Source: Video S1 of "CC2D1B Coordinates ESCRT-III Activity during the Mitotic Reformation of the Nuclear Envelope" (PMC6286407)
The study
The authors work on how human cells rebuild the nuclear envelope after mitosis. They ask whether CC2D1B, a protein that binds ESCRT-III membrane-remodelling proteins, has a role in this, mainly by removing it and filming dividing cells.

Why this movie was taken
It compares live HCT116 cells (human cell line) treated with control siRNA (label siCtrl) or siRNA against CC2D1B (label siCC2D1B). The two conditions play one after the other, not side by side; siCC2D1B starts at 13 s of playback. Green is GFP-NLS, a GFP with a nuclear import signal, used to report nuclear compartmentalization by its nucleus-to-cytoplasm ratio. Red is H2B-mCherry, marking chromatin; overlap looks yellow to orange. Wide-field fluorescence, 40x oil objective, one image every 5 min; stacks of 3 slices 0.9 µm apart were acquired. No clock or scale bar is visible in the two frames seen.

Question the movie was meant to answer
How is GFP-NLS distributed between nucleus and cytoplasm through and after cell division, and does this differ between the two siRNA treatments?

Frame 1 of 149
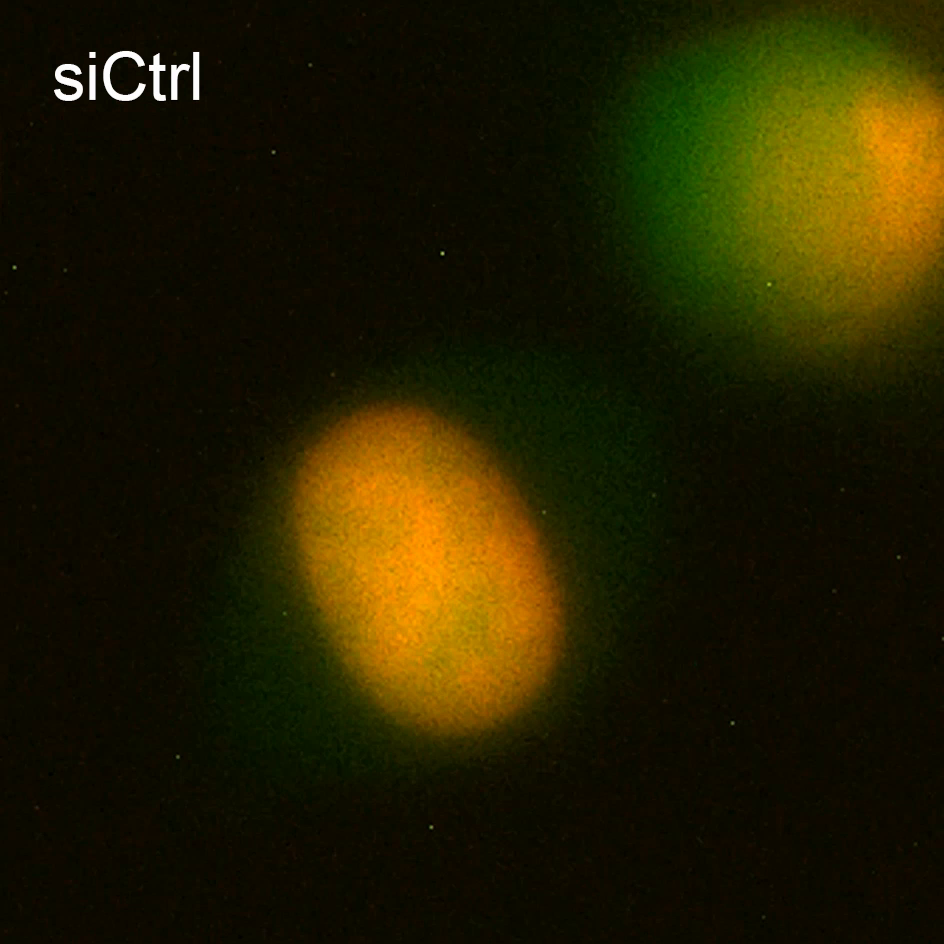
The control cell is in interphase, with a sealed nuclear envelope that keeps nucleus and cytoplasm chemically distinct. GFP-NLS fills the same smooth oval as the H2B-mCherry chromatin, while only a faint haze of it marks the surrounding cytoplasm. From other work, that gradient is known to be a balance: importins carry the NLS cargo through nuclear pores and RanGTP releases it inside, while the small protein slowly leaks back out. A strong nuclear signal therefore requires both working import and an envelope without large holes. The chromatin is evenly spread, with no condensed chromosomes, so this cell shows no sign of entering mitosis yet.

The neighbour at the edge of the field differs: GFP-NLS extends well beyond its chromatin signal into a rounded cell body. It is probably in mitosis, with its envelope open and the reporter mixed through the cytoplasm, but it is blurred and cut off, so out-of-focus light could contribute.

When human cells divide, the envelope is dismantled, then membrane from the ER wraps the daughter chromosomes and ESCRT-III helps close the remaining gaps. The experiment will use the return of GFP-NLS to daughter nuclei to ask whether losing CC2D1B disturbs that resealing; this cell sets the normal baseline.

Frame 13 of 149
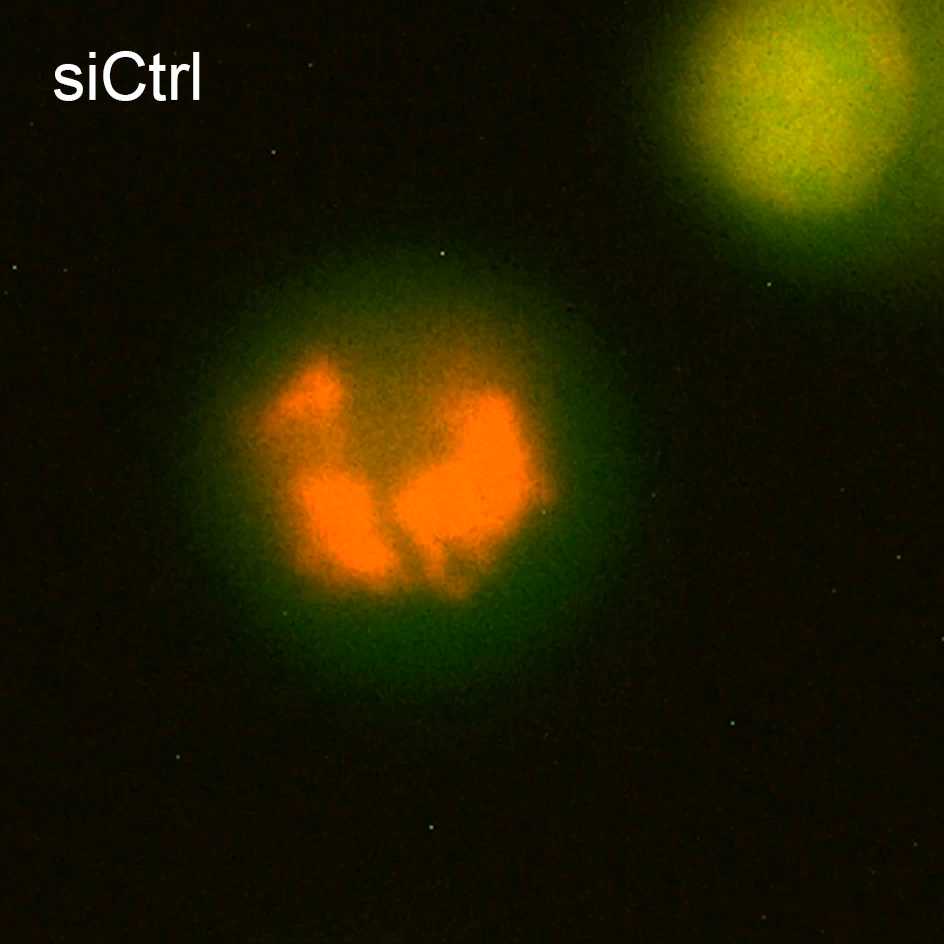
The control cell has entered mitosis and dismantled its nuclear envelope, abolishing the compartment GFP-NLS was reporting. The nucleus keeps its reporter until frame 9. At frame 10 the cell rounds and its cytoplasm brightens while the nucleus is still smooth, so the barrier is already leaking. By frame 11, about 10 min after frame 9 if each movie frame is one time point, H2B-mCherry has resolved into condensed chromosomes and GFP-NLS is even across the cell. With no barrier to hold imported cargo, the small reporter simply diffuses out. From other work, CDK1 and partner kinases drive this by disassembling pores and lamina.

The chromosomes now form dense clumps partly encircling a clearer centre, typical of prometaphase: they are probably gathering around the spindle, seen obliquely, and have not formed a metaphase plate.

The neighbour is probably finishing its own division. GFP-NLS is even across its chromatin and cell body through about frame 5, when a curved, uncondensed nucleus is in focus. The nuclear signal then rises about 1.5-fold relative to H2B-mCherry by frame 8 and changes little by frame 12, so nuclear import resumes within a few time points. This is a second control example of recovery, though partly out of view.

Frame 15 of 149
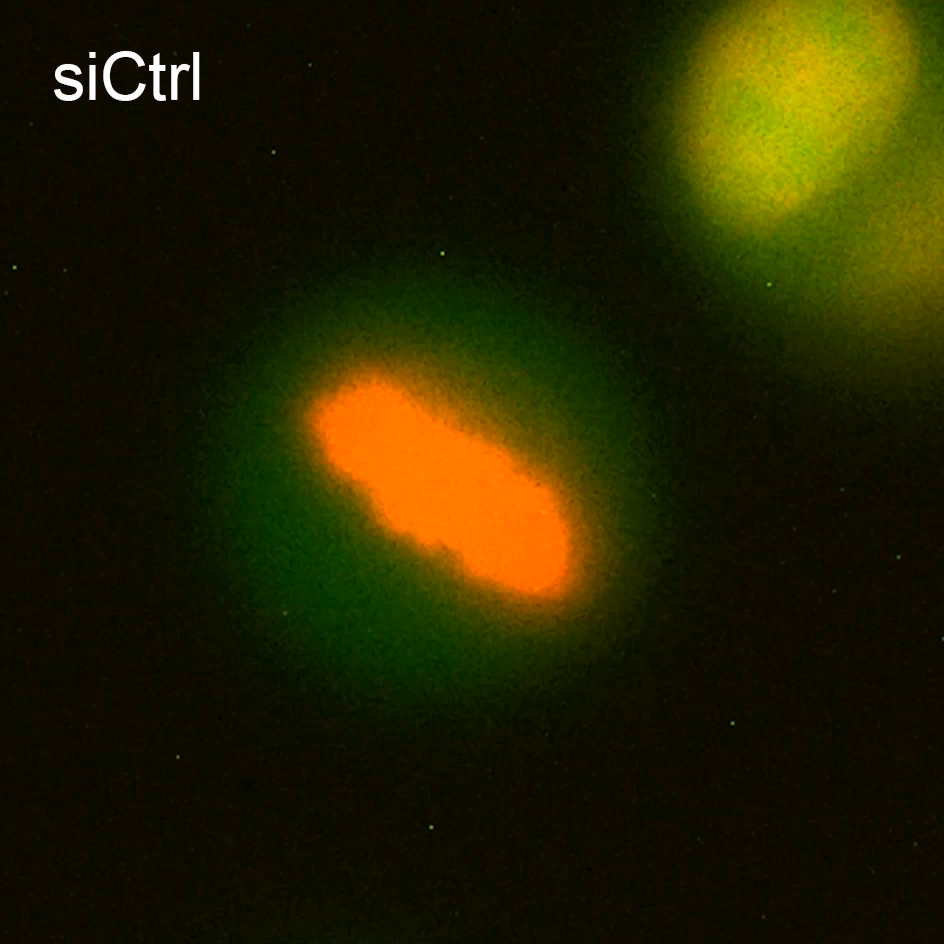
The control cell has gathered its chromosomes into a metaphase plate, moving from prometaphase in about 10 min if each movie frame is one time point. The clumps that surrounded a clearer centre first merge into a ragged bar with a few protruding masses, then pack into a compact, straighter plate seen edge-on. From other work, microtubules capture kinetochores, and motors and polar ejection forces push and pull chromosomes to the spindle equator. The plate also turns by roughly 20° between the last two time points, so the spindle is probably rotating, as dynein pulling on astral microtubules is known to do, although the whole rounded cell could be turning.

GFP-NLS remains spread through the cell on both sides of the plate, with no rim or compartment around the chromosomes, so the envelope is still open. The neighbour keeps its reporter concentrated in a smooth nucleus, which shows that the loss of compartmentalization belongs to the mitotic cell. Chromosome segregation has not begun.

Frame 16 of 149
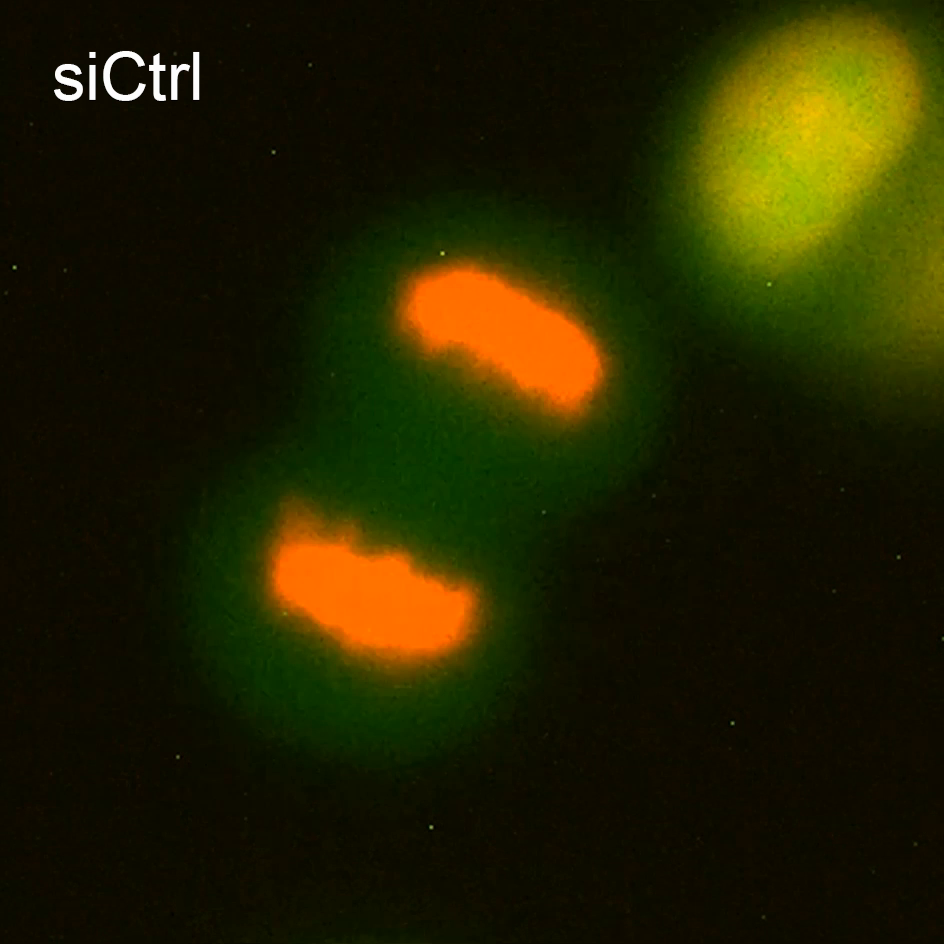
The control cell has split its sister chromatids and entered late anaphase within one interval, about 5 min if each movie frame is one time point. The single plate is now two compact H2B-mCherry masses, separated by roughly the plate's former length along an axis close to its perpendicular. From other work, APC/C triggers separase to cut cohesin, then shortening kinetochore fibres and spindle elongation pull the sisters apart. Each mass is smoother toward its pole and more ragged toward the midzone, probably because the arms trail the kinetochores; no chromatin bridge is visible.

The cell has also elongated and narrowed between the masses, so cytokinesis has probably begun, with an actomyosin ring tightening the waist.

GFP-NLS still fills both cell halves and the space between, without visible enrichment at the chromatin, though the intense H2B signal could mask a little. Functional nuclear compartments have therefore not returned, even if membrane is already gathering on the chromosomes, which these markers cannot show.

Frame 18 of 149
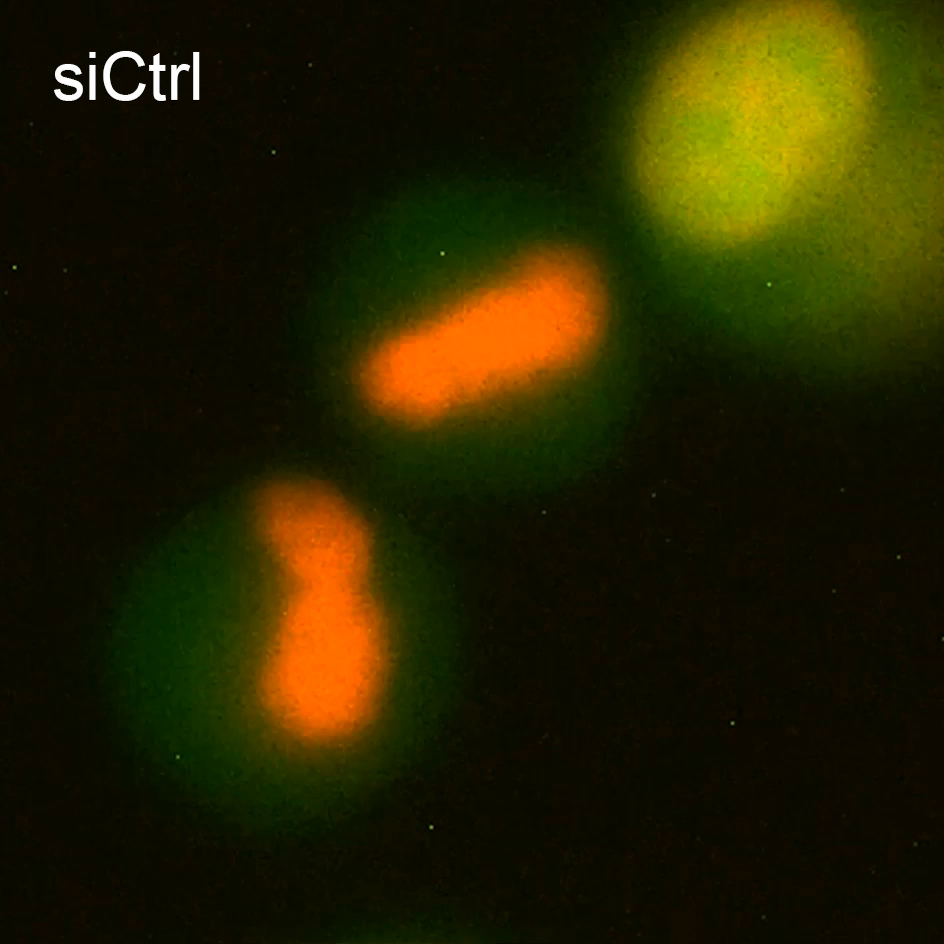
The control cell has completed furrowing, leaving two rounded daughters in telophase. GFP-NLS spanned the midzone in late anaphase; about 5 min later, if each movie frame is one time point, a dark gap divides it, confirming the cytokinesis I suspected. A thin midbody bridge probably still connects the daughters, but no marker would show it, so abscission cannot be judged.

Within each daughter the chromatin first comes to lie on the side nearer the former midzone, although the sister masses drift about 10% farther apart as the cells separate. One mass bends with its hollow toward the pole, perhaps around its centrosome. By now each has turned by about 55°, so the sisters no longer lie parallel. The loosening spindle probably lets them reorient, though the daughters themselves may be rolling.

H2B-mCherry remains compact, with softer outlines that could reflect early decondensation or defocus. GFP-NLS still fills both cytoplasms without clear nuclear enrichment: allowing for the intense chromatin signal, nucleus and cytoplasm are about equal, so import has not visibly resumed and resealing remains unproven.

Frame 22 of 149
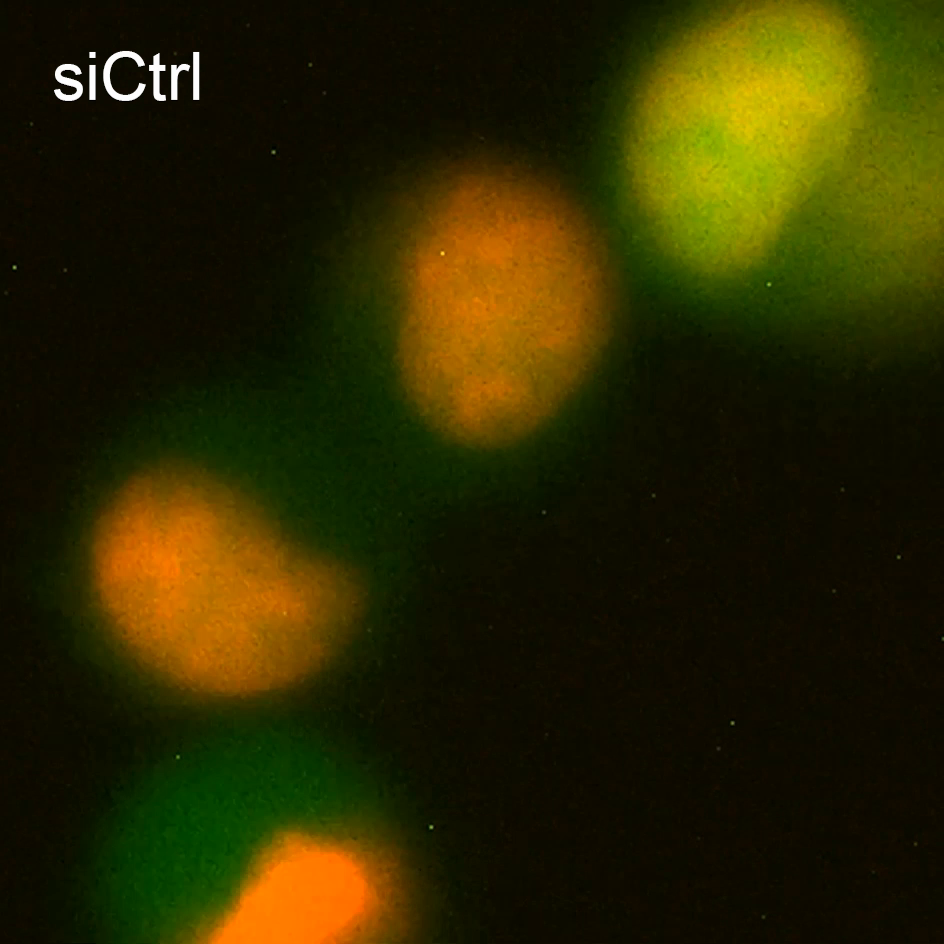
The control daughters are rebuilding interphase nuclei: over about 20 min, if each movie frame is one time point, chromatin decondenses and nuclear import resumes. H2B-mCherry dims as the compact rods broaden, most sharply around frame 20, consistent with the same chromatin filling a larger volume.

GFP-NLS rises inside each nucleus while the cytoplasm fades, giving a nuclear signal roughly twice the cytoplasmic one by now, about 30 min after anaphase. Import therefore outpaces leakage through an at least largely sealed envelope. From other work, imported proteins help drive nuclear swelling. H2B dilution also makes the reporter easier to see, so the start of import cannot be timed exactly. The contrast is still short of what the mother cell showed before mitosis, so refilling is incomplete; the neighbour's brighter nucleus is a poorer guide, since it may simply express more reporter.

One daughter nucleus stays kidney-shaped, and its notch swings toward its sister, so the nucleus or whole cell rotates; a centrosome in the notch might guide this. Another cell entering the field has compact chromatin and diffuse GFP-NLS, so it is probably mitotic.

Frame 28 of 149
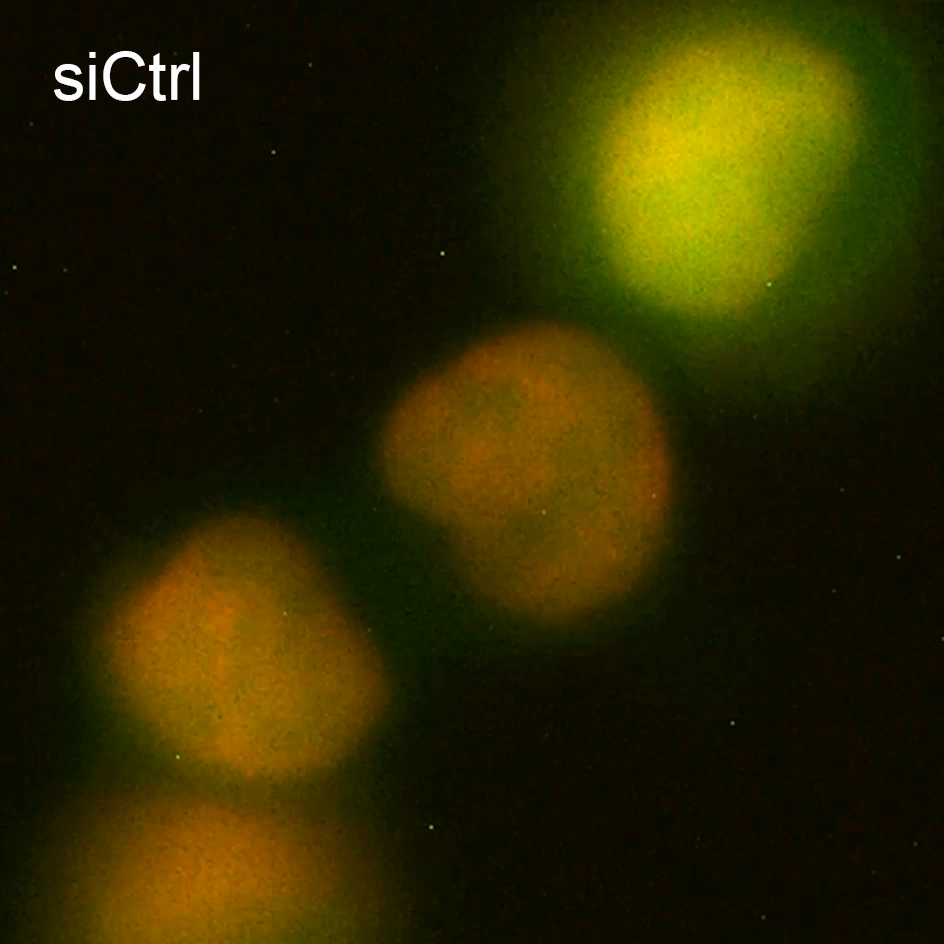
The control daughters keep their compartments and continue expanding their nuclei into early G1, about 30 min if each movie frame is one time point. Growth is clearest in the daughter nearer the bright neighbour: its oval nucleus broadens within about 10–15 min, then changes more slowly. H2B-mCherry dims as chromatin spreads, and darker patches within it are probably nucleoli re-forming. GFP-NLS stays nuclear above a faint cytoplasm, so import still exceeds leakage, although its level remains well below the neighbour's.

Both nuclei now carry an indentation facing the sister. The broader nucleus acquires its notch around frames 25–26, perhaps because centrosomes and microtubules gather toward the old division site, which these markers cannot show.

The cell that entered the field was probably in late mitosis: its compact chromatin opens into a lobed, patchy mass by frame 23, and its cytoplasmic GFP-NLS falls sharply by frame 24. That suggests rapid decondensation and import, but it then blurs, so its later filling cannot be judged.

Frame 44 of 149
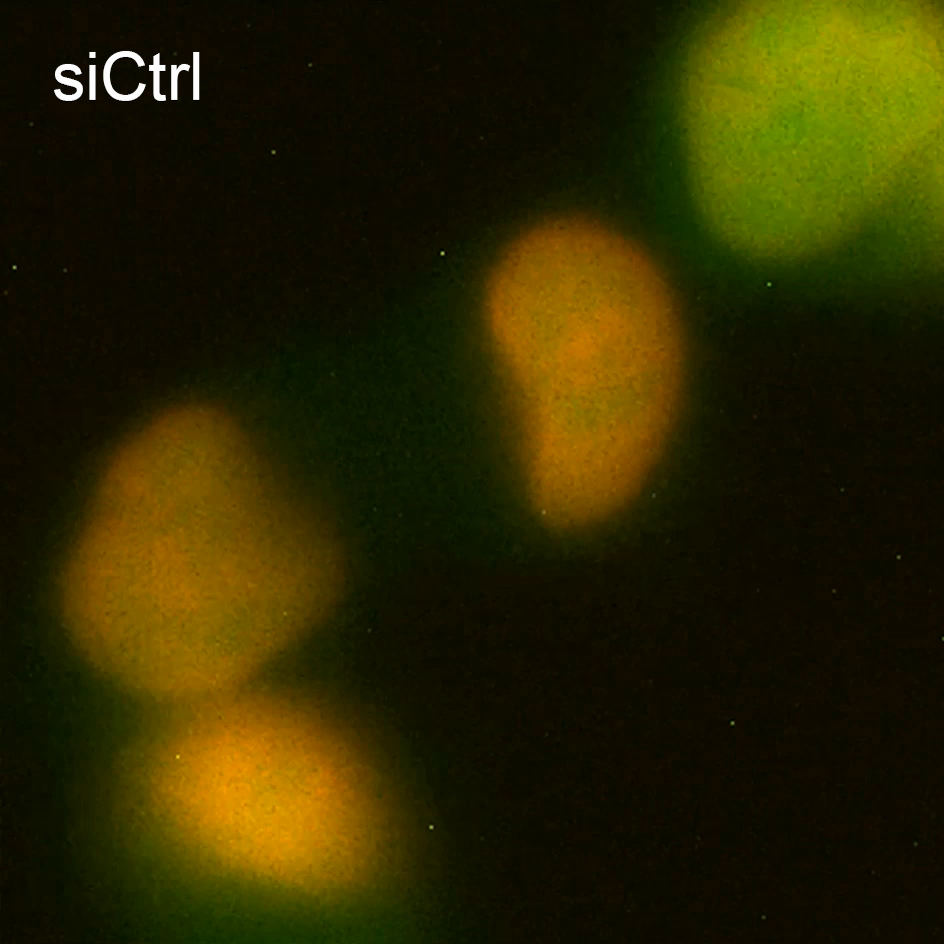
The control daughters hold GFP-NLS in their nuclei through about 80 min of early G1, if each movie frame is one time point, so their envelopes stay sealed enough for import to outpace leakage. The seal also survives strong deformation. In the daughter nearer the bright neighbour, the notch deepens until the nucleus is a crescent by frame 36, then becomes shallower as the nucleus elongates and moves away from its sister, with no visible burst of reporter into the cytoplasm. Cytoskeletal forces during spreading and migration probably shape it. Its smaller profile and brighter H2B and GFP-NLS suggest tilting or narrowing rather than loss of contents, so the brightening alone does not show more import.

The sister nucleus loses most of its indentation, which argues against a fixed structural defect. Compartmentalization finishes recovering early in this interval: the nuclear signal climbs from about three to about four times the cytoplasmic one by frames 32–36 and then holds. GFP-NLS barely changes relative to H2B inside the nuclei, so the gain shows mainly as a clearing cytoplasm.

The late-mitotic cell beside them returns closer to focus with a smooth oval nucleus containing GFP-NLS, supporting successful import there too, although blur prevents a reliable ratio.

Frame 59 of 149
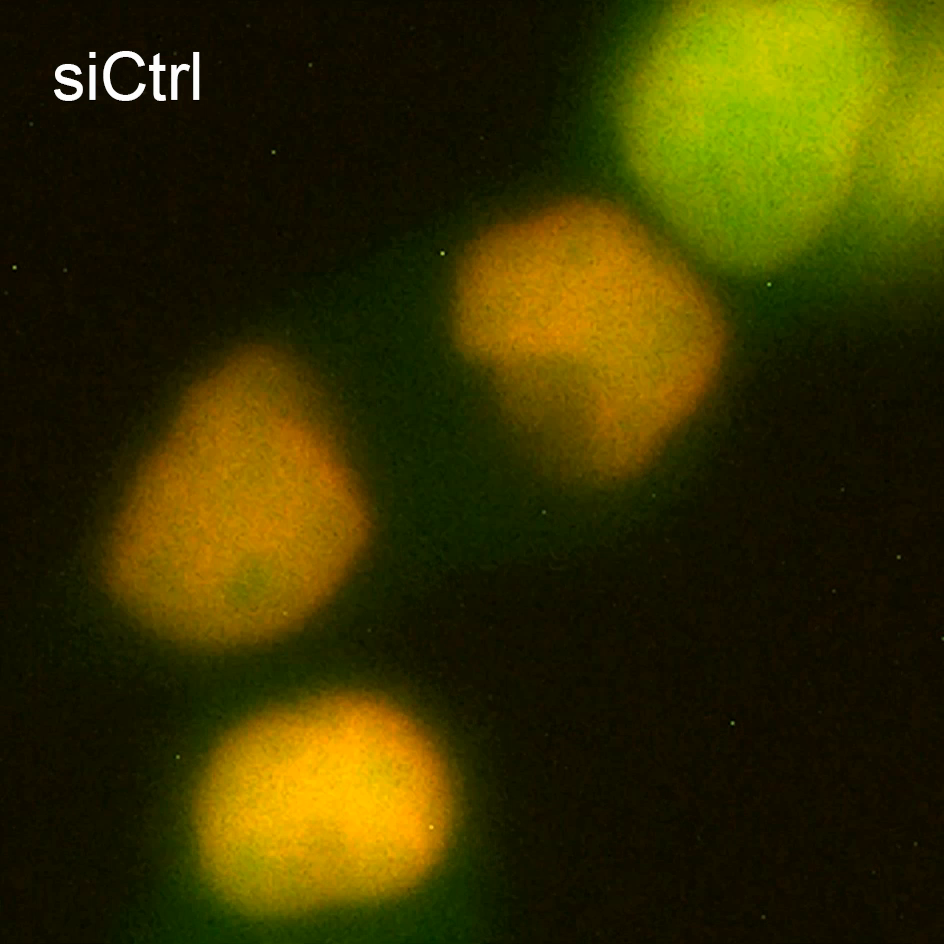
The control daughters keep nucleus and cytoplasm separate about 3.5 h after anaphase, if each movie frame is one time point, so import still outpaces leakage through their resealed envelopes. GFP-NLS stays nuclear above a faint cytoplasmic haze, and the ratio shows no clear further rise, suggesting that any refilling is now slow.

The nuclei remain soft and mobile. In the daughter nearer the bright neighbour, the notch sharpens by frame 51, then becomes a dim lobe in which H2B and GFP-NLS weaken together. This is probably a thinned or out-of-focus part of the nucleus, perhaps pressed by the centrosome or cytoskeleton; a rupture should have released reporter without lowering H2B. The sister becomes pear-shaped, and a small H2B-poor spot that retains GFP-NLS is probably a nucleolus.

The formerly late-mitotic cell also indents near frame 51 and rounds up again. Now in better focus, it shows strong nuclear GFP-NLS, confirming successful import there, though sharper focus contributes to its brightening.

